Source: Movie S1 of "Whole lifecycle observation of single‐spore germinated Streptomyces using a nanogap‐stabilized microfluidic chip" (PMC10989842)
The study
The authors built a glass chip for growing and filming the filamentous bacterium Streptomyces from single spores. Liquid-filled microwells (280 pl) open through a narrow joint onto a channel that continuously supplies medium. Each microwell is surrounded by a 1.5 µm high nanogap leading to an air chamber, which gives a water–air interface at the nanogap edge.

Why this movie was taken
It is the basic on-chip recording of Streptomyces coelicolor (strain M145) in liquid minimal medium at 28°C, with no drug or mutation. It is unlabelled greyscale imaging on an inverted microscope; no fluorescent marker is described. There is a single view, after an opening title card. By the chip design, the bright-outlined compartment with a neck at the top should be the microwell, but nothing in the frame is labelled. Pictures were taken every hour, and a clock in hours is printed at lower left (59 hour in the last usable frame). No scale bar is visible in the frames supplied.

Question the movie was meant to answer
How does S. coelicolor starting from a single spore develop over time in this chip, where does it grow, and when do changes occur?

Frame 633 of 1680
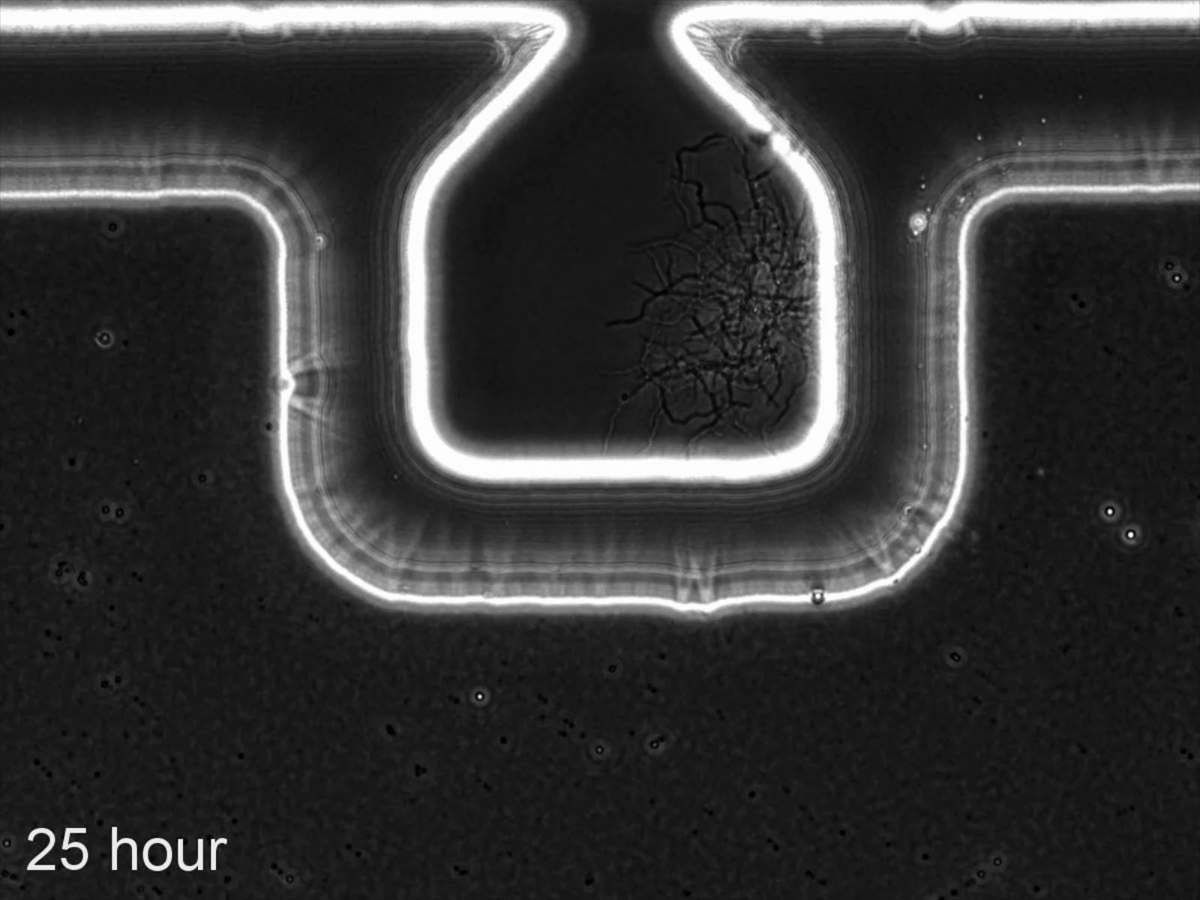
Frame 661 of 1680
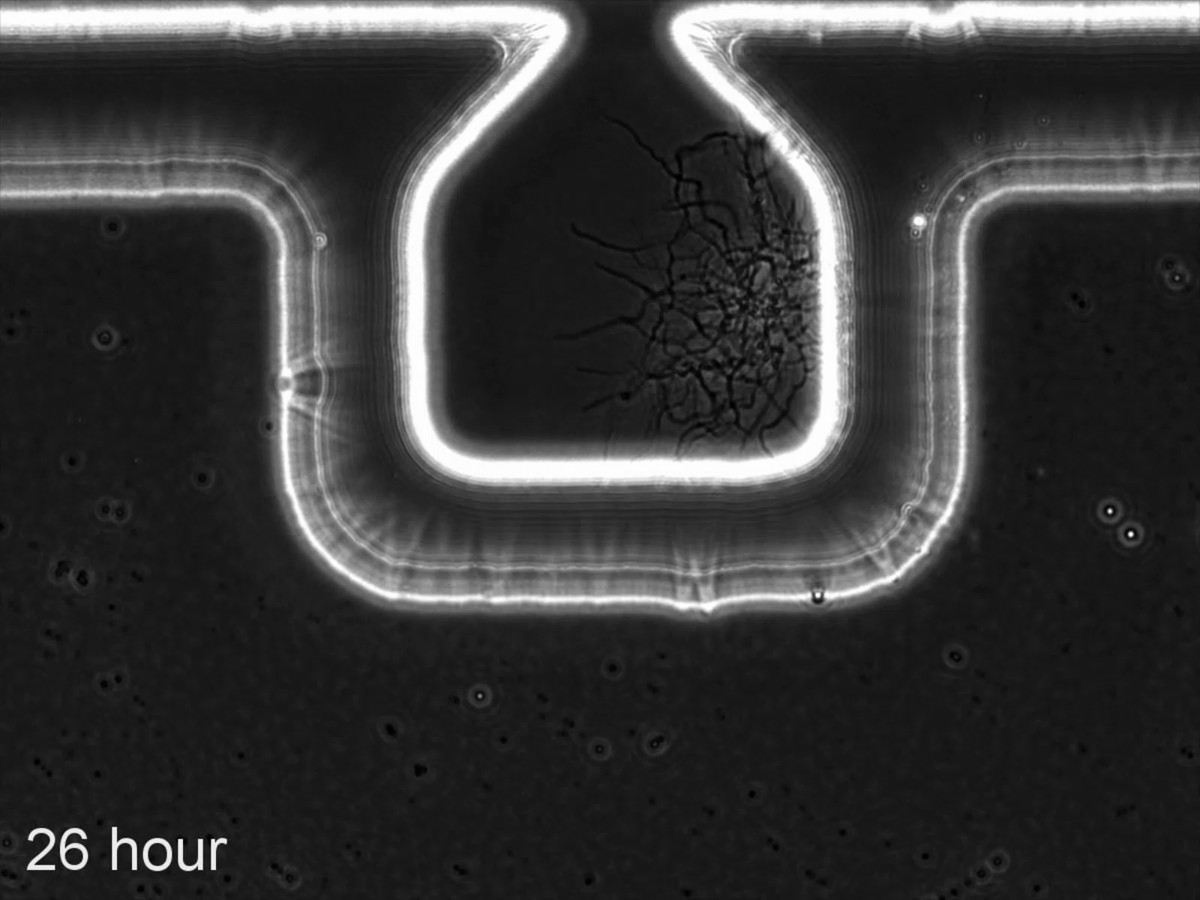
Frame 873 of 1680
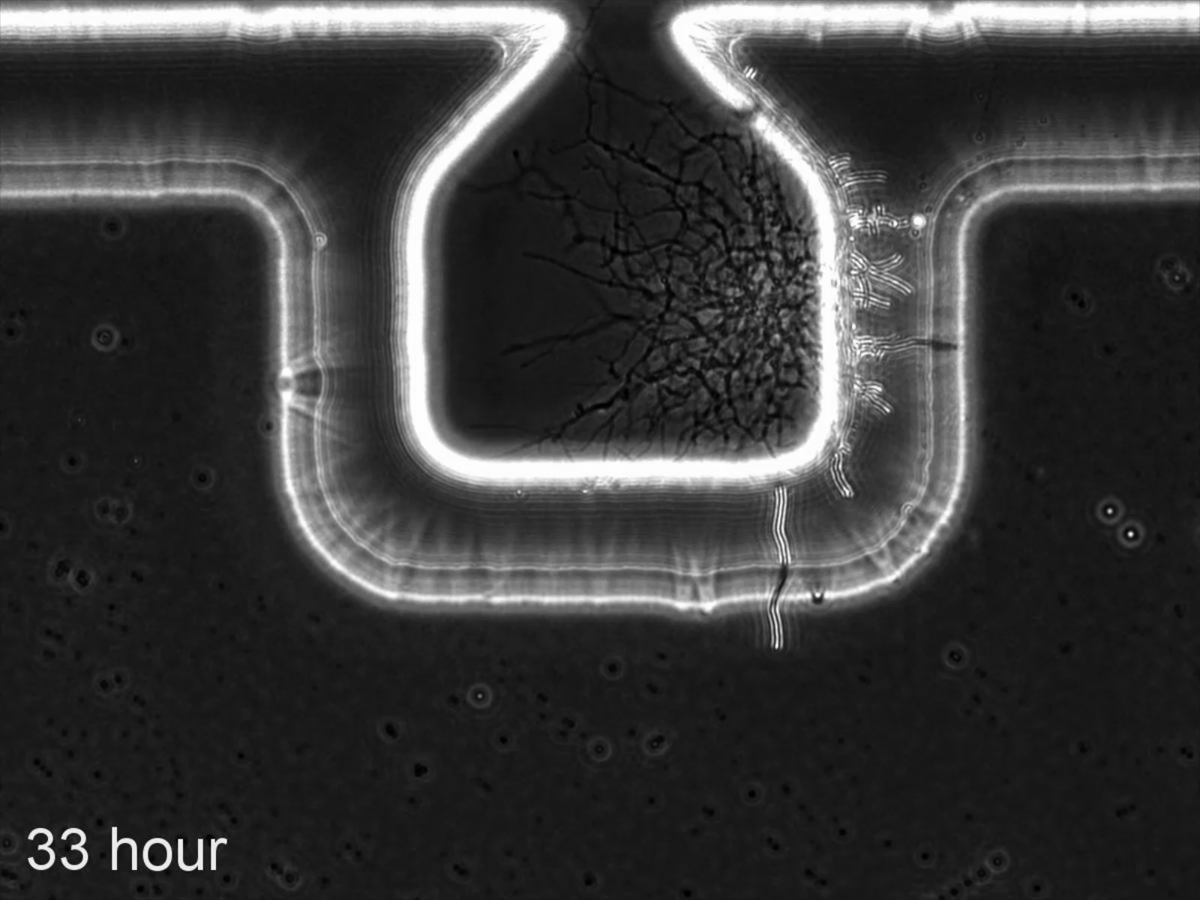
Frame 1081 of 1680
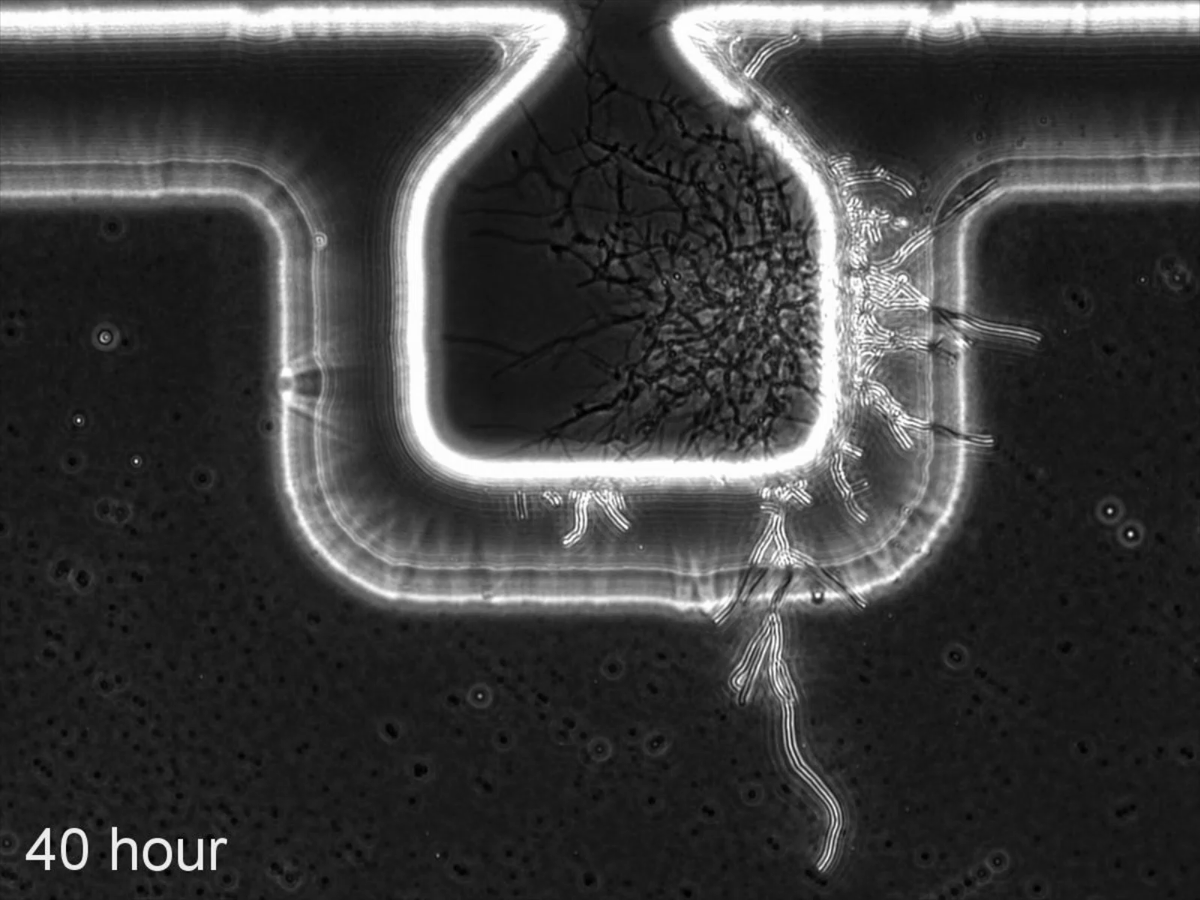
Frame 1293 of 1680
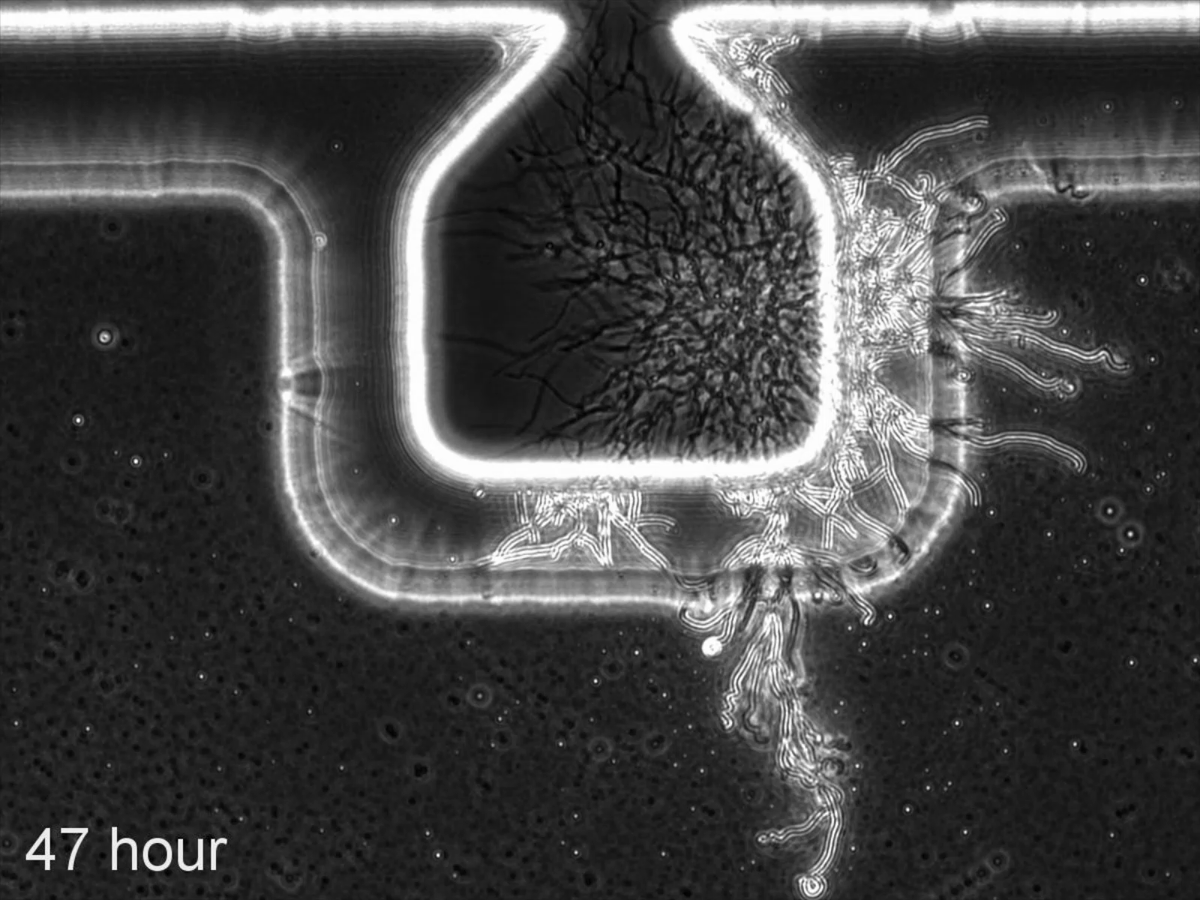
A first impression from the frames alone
A particle fixed since 7 h disappears when a beaded hypha reaches it, and that hypha then stops. Seen: the particle holds one position from 7 to 33 h. At 32-33 h a beaded hypha from the well wall ends just short of it. By 35 h the particle is gone from its old place, and a bright dot sits slightly nearer the well, at about the hypha's end. That end barely moves through 41 h while neighbours advance. Inference: the particle may be a water droplet absorbed into a liquid film around the hypha, or debris pulled in by capillarity. Either would be indirect evidence that gap hyphae carry a wet film, a point the notes left open. The halt could be local flooding or contact arrest.

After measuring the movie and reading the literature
Speck jumps back onto a bacterial filament tip
In one event, a speck that had sat still for at least 26 hours was found about 14 pixels (roughly 5 micrometres) back, on the tip of a Streptomyces filament, in the first hourly picture after that tip reached it; six other specks passed by filaments did not move, and what caused the jump was not tested.

What is missing first: there is no image of liquid, no bead control and no picture between 33 and 34 h. The cause of this event is therefore untested, and the event is single.

In this chip, hyphae of Streptomyces coelicolor leave a liquid well and cross a 1.5 um air-filled gap. A bright particle lay in that gap from 7 h, still to within 1 px from 26 to 33 h. One hypha grew to it by 33 h, with only a narrow dark line between them. One hour later the old site was empty and the particle lay 14 px nearer the well, on the end of the hypha (NCC 0.73). So it did not disappear, as first described; it moved, about 5 um by a scale borrowed from Movie S2. A bright body stayed on the hypha to about 43 h.

This is not an imaging fault. The field drifted no more than 0.05 px, the base of the hypha and a bead on it stayed fixed, and among 104 tracked blobs it is the only one in hypha-free gap that changed sharply in that hour. None of 67 blobs never reached by hyphae was lost.

The move was inward, against growth, so a simple push is excluded. A meniscus, dry adhesion or shortening of the covered tip could each do it. I favour a meniscus acting on a solid or damp particle, at 45%. A pure droplet is less likely, because the body was lobed at 7 h and remained discrete afterwards.

The wider claim is weak. Of seven small objects reached or closely passed by a hypha with a readable outcome, only this one moved; the six others, all in the air chamber and at unknown depth, stayed. Five more, including all three other gap objects tested, became unreadable when covered. In Movie S2 no clear contact occurs. Hence the event does not show that gap hyphae in general are wet, and the paper's own evidence of hydrophobic aerial hyphae speaks against it for mature ones.

The proposed arrest of growth is not specific: of four other tips or branches, two stalled at about the same time, one slowed later and one advanced.

The paper's text and its four main figures do not show the event. Figure S1, which covers this experiment, could not be opened. The nearest work opened is PMC8292388: fungal hyphae drag water films through thin chips, and particles gather along them. What is left as new is one instance in a bacterium.

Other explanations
1. Aqueous droplet merging with liquid on the hypha, 20%. FOR: round and bright after refocus; bright area falls after contact. AGAINST: lobed at 7 h, and a discrete body remains to about 43 h.
2. Dry adhesion, electrostatic attraction, or shortening/bending of the terminal segment, 22%. FOR: nothing wet is seen; the segment beyond the bead at x=895 is covered after 33 h and cannot be followed. AGAINST: base and bead do not recoil.
3. Particle freed for an unrelated reason, 11%. FOR: hourly sampling; a single event; most encounters do nothing. AGAINST: at least 26 h still, 0 of 67 unreached blobs lost, and it came to rest on the tip.
4. Imaging artefact (drift, refocus, splice), 2%. AGAINST: drift <=0.05 px and stable blobs.
HALT after contact: ordinary stalling is enough, since uncontacted tips stop too.

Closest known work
Nearest: PMC8292388 (opened, passages). Fungal hyphae in thin soil chips drag water films into air-filled pores, menisci form around hyphae, droplets form along them, and mineral particles accumulate along hyphae as water moves. Same: liquid around filaments in a thin air-filled chip, particles gathering on them. Differs: fungi, 7 um height, and no single particle moved onto a tip at contact in the passages read. Left as new: only the single event, in a bacterial hypha in a 1.5 um gap.
PMC13637486 (opened, passages): Pythium hyphae move liquid across an unsaturated channel, liquid imaged by fluorescence; oomycete, bacteria as cargo.
PMC10924533 (opened, passages): viral particles in liquid films on Pythium; no contact event.
PMC5314377 and PMC3079736 (search results only): rodlins and chaplins coat S. coelicolor aerial hyphae and make them hydrophobic; this argues against a wet outer film on mature hyphae.
PMC8397704 (search result only): spores carried by motile bacteria; different mechanism.

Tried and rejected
Drift, refocus, splice: rejected. Recoil of the whole hypha: rejected by fixed base and bead. Unrelated particles lost in the same hour in hypha-free gap: none.
Against the reading: 6 of 7 readable encounters gave no move. A first automatic screen flagged 49 of 116 blobs as reached, 38 staying, 2 moving and 9 unclear. I do not use its 38: it excluded the target and its search reach (8 px) was shorter than the jump, and several flagged blobs were only near a hypha or already under one. Its 2 'moves' are a featureless edge line and a weak match, not particles. A check repeats the test on chosen objects with the target as the positive case.
Signal loss of the particle from 7 to 25 h (75,012 to 57,443) is matched by dimming of a control dot (236 to 174), so it does not show drying. An apparent 2.6 px move in Movie S2 fell to <0.5 px with better crops.
Halt as a specific response: rejected.

